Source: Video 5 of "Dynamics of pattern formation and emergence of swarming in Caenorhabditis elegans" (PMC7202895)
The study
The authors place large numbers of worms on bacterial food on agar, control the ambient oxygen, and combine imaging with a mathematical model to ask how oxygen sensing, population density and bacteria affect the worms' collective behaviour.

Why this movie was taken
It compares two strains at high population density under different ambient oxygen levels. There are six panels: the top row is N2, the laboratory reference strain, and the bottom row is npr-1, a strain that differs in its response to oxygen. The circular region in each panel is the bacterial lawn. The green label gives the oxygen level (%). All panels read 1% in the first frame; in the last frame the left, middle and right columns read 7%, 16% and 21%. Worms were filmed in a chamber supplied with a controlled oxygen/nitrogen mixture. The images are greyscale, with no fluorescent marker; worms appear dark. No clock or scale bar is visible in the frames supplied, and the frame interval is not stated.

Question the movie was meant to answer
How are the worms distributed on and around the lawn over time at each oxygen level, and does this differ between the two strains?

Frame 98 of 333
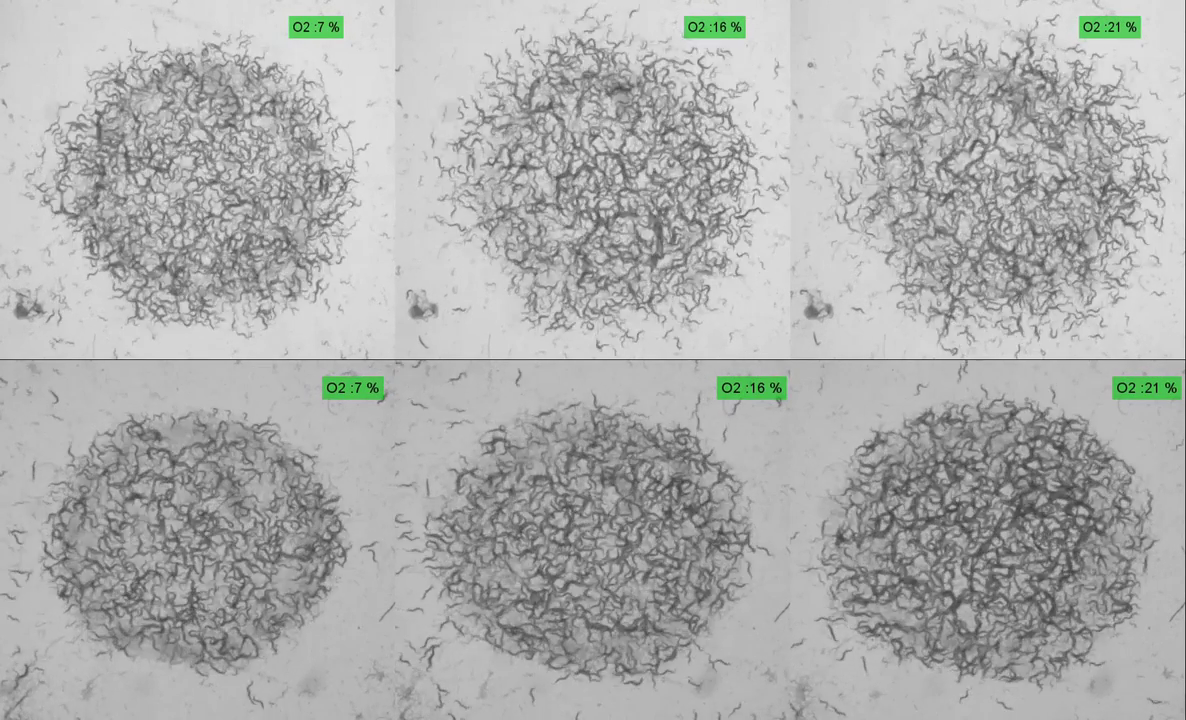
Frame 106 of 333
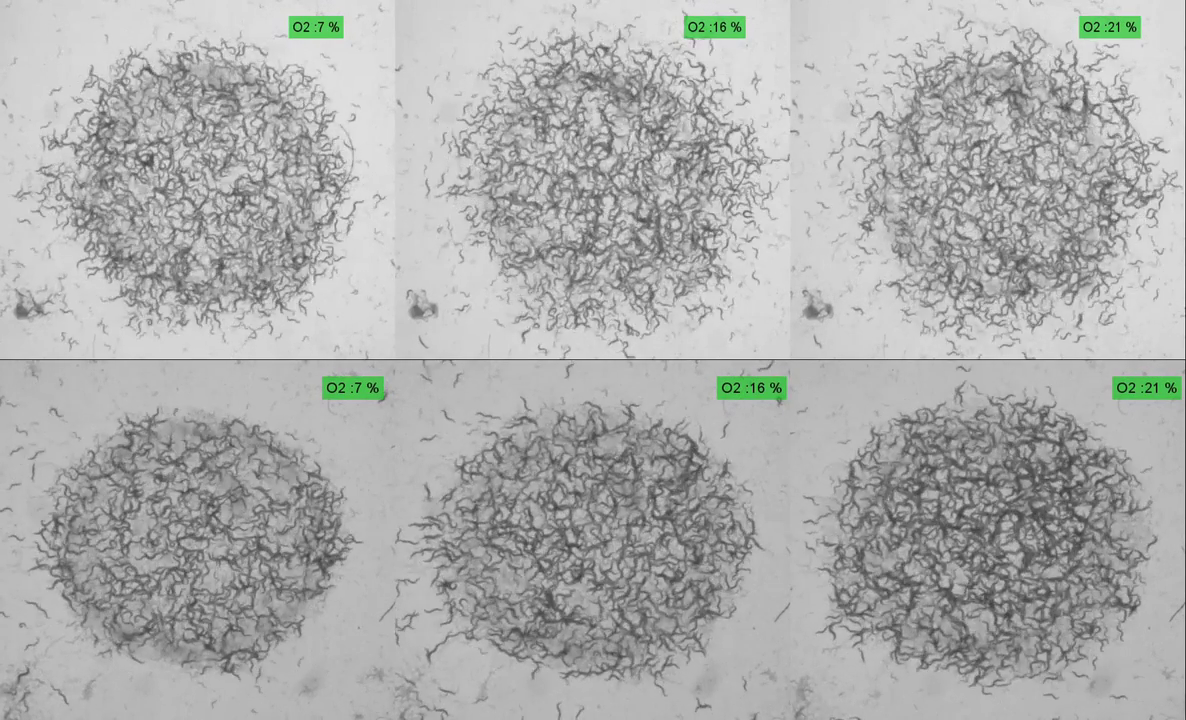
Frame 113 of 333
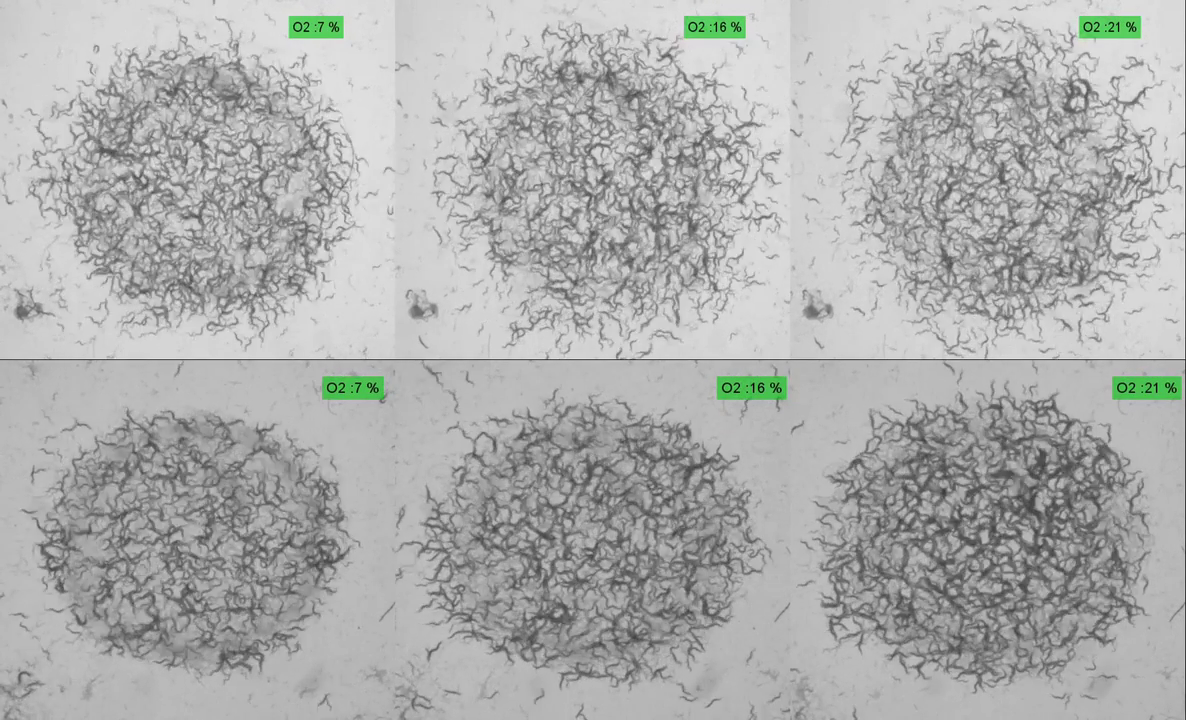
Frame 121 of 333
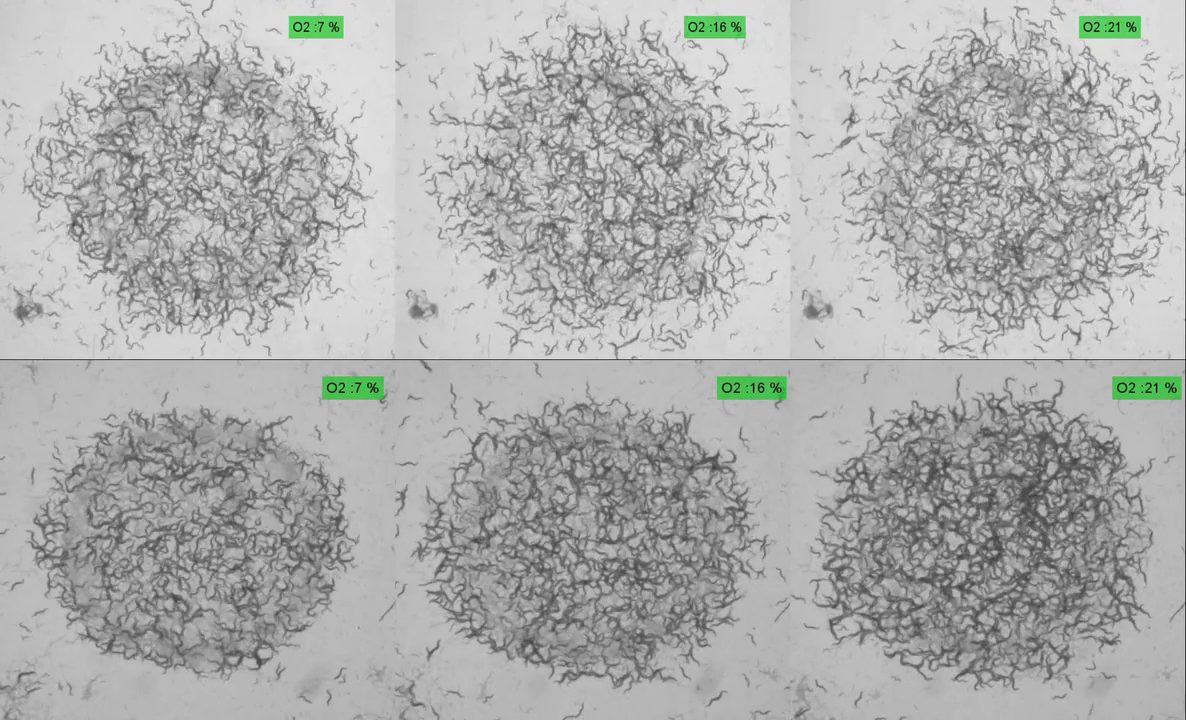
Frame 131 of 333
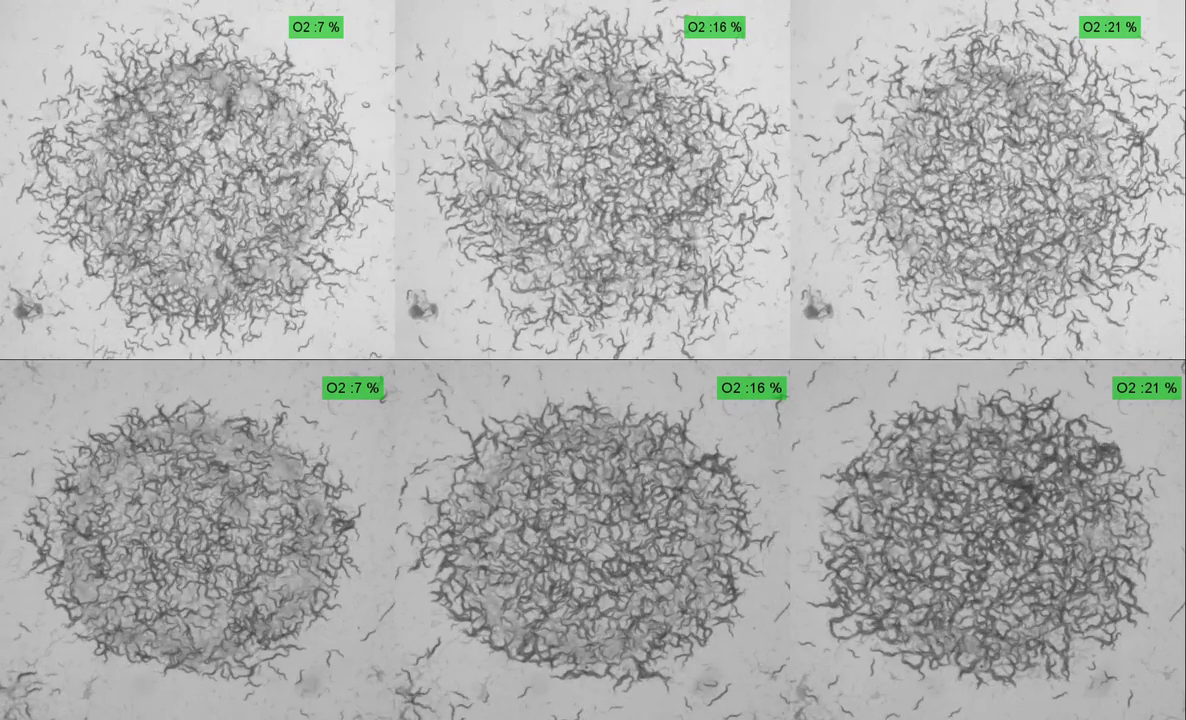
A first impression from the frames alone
Transient coarsening at 7% around the onset of slowing, followed by a return to a finer mesh. Seen in frames: around 113-131 the 7% populations look more uneven than during most of the 1% baseline. N2 show successive clearings in different places (113, 114, 121-124, 131), with worms packed side by side around them, and npr-1 show thicker strands at 113-121. By 143-165 both look finer and more uniform. The notes treated each clearing as ordinary turnover, but together they suggest a brief window of stronger clustering. Inference: as oxygen recovers, the lawn may pass through a range where speed depends steeply on oxygen, so density becomes briefly unstable and then stabilises once oxygen passes that range. Alternatively, partly slowed worms simply make longer contacts.

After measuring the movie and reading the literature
Worm crowd briefly clumps as oxygen returns
In this movie, when oxygen was raised from 1%, dense crowds of the N2 worm strain (3 of 3 panels, probably one plate) briefly became patchier, with bare clearings, and then evened out as the worms slowed down.

What could not be tested comes first. There is no constant-1% control, no measured oxygen for this movie and no clock, and single worms could not be tracked. The same debris and scratches recur across columns (3 and the frames supplied), so each row is probably one plate switched repeatedly. The cause is therefore open.

The first reader saw the 7% lawns become briefly patchier around frames 105-131 and then finer. For N2 this is right. After the switch at frame 86, unevenness rises from 0.134 to 0.152 and the sparse area triples; both then fall to or below their 1% values. In 24-25 of 27 frames they exceed every baseline frame. Three thresholds, fixed cover and the lawn core agree. At the largest scale measured, and in clearing radius, there is no clear peak. In npr-1 at 7% the rise is smaller (11 of 27 frames) and the larger clearings stay, so a return to a finer mesh is not shown.

The episode is not special to 7%. At high density it appears in 3 of 3 N2 panels and clearly in 1 of 3 npr-1 panels (21%, earlier than the stated window); npr-1 at 16% is weak. The low-density movie repeats it in 3 of 6 panels and lacks it in npr-1 at 7%. In N2 the peak comes sooner when the target oxygen is higher (111, 117, 120), as if each lawn crossed a common state; in npr-1, 16% and 7% are tied.

In N2 at 7%, image decorrelation at one and five frames is unchanged until about frame 131, so the patchiness begins while worms still move fast. But the SD peak leads slowing by more than five frames in only 3 of 6 panels and coincides with it in the rest, so longer contacts between slightly slowed worms remain possible. The steep-speed instability has the wrong sign under the paper's own criterion, because speed falls as oxygen rises from 1 to 7%. Spreading past the lawn edge happens at the same time; it may contribute, but N2 evens out while cover outside stays high. Collision alignment is a candidate, weakly supported: nematic order exceeds its baseline maximum in only 2 of 6 panels. I put a temporary growth of density fluctuations on leaving hypoxia at about 40%.

The paper reports randomization at 1% and final patterns; the figures named for this movie show late snapshots or endpoints. Collision-made bundles are known off food, and hypoxia-driven running in single worms is known. I found no report of this passage in a limited open-access search.

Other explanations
1. Outward migration drains patches of lawn (about 25%). For: cover outside the edge rises in all 6 main panels over the same period, interior cover dips (N2 7% 0.413 to 0.382), and baseline SD correlates negatively with cover (to -0.72 in npr-1). Against: in N2 7% the signal persists at fixed cover and in the core, and vanishes while outside cover stays near 0.29 and interior cover returns to 0.419. npr-1 7% also persists at fixed cover.

2. Partly slowed worms make longer contacts (about 20%). For: the peak coincides with slowing onset in 3 of 6 panels; the N2 7% sparse-fraction peak is at onset; N2 21% density-field lag-5 correlation rises from 0.43 to 0.62 (N2 7% 0.35 to 0.43). Against: lag-1 and lag-5 image correlations in N2 7% show no slowing until about 131. Small slowing or a slow minority is not excluded.

3. Ordinary turnover at 1% plus drift (about 5-10% for N2 7%; about 35% for npr-1 7% and npr-1 16%). For: clearings recur at baseline and SD drifts up. Against in N2 7%: 24-25 of 27 frames exceed every baseline frame. A constant-1% plate, which would decide this, does not exist.

4. The paper's aerotactic instability (about 5%): wrong sign below about 8% oxygen; fits the later lasting coarsening.

5. Threshold, brightness or posture artefact (under 5%): rank-thresholded and three-threshold versions agree; straightness goes on rising after the unevenness falls.

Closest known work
Nearest, opened: PMC7202895 (source). Same movie, V(O) curves, randomization at 1% and final patterns. Left as new: the temporary patchiness between these two states.

PMC6522220 (Ding et al. 2019, passages opened): N2 'disperse after initial transient aggregation'. Same: a temporary N2 cluster. Differs: 40 worms, no oxygen step, start-of-assay effect.

PMC6379388 (Sugi et al. 2019, passages opened): nematic alignment on collision makes dynamic bundles with bare compartments. Differs: off food, persistent, no oxygen passage.

PMC9249223 (hypoxia escape 2022, passages opened): 7 to 1% gives brief turning then sustained fast forward movement; single-worm activity was also recorded on return to 7%. No collective density.

PMC13252393 and PMC9640710: titles and abstract openings only, not opened.

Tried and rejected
Maximum inscribed clearing radius was too noisy (N2 7% 7.5±1 to 9.1, inside the baseline maximum of 10.8). Sigma-16 SD showed no N2 7% peak (0.030±0.003 baseline, 0.031-0.033 in the episode), so the effect is at small to middle scales. Density-field lifetime changed little at 7% (N2 lag-5 0.35 to 0.43; npr-1 0.44 to 0.44). Video 9 was too coarsely kept. A first metrics script gave no output; the rerun printed nothing for the last panel, recovered in a check. A check output was truncated: fixed-cover values for npr-1 16% and 21% in the main movie, and part of N2 21%, were not read.

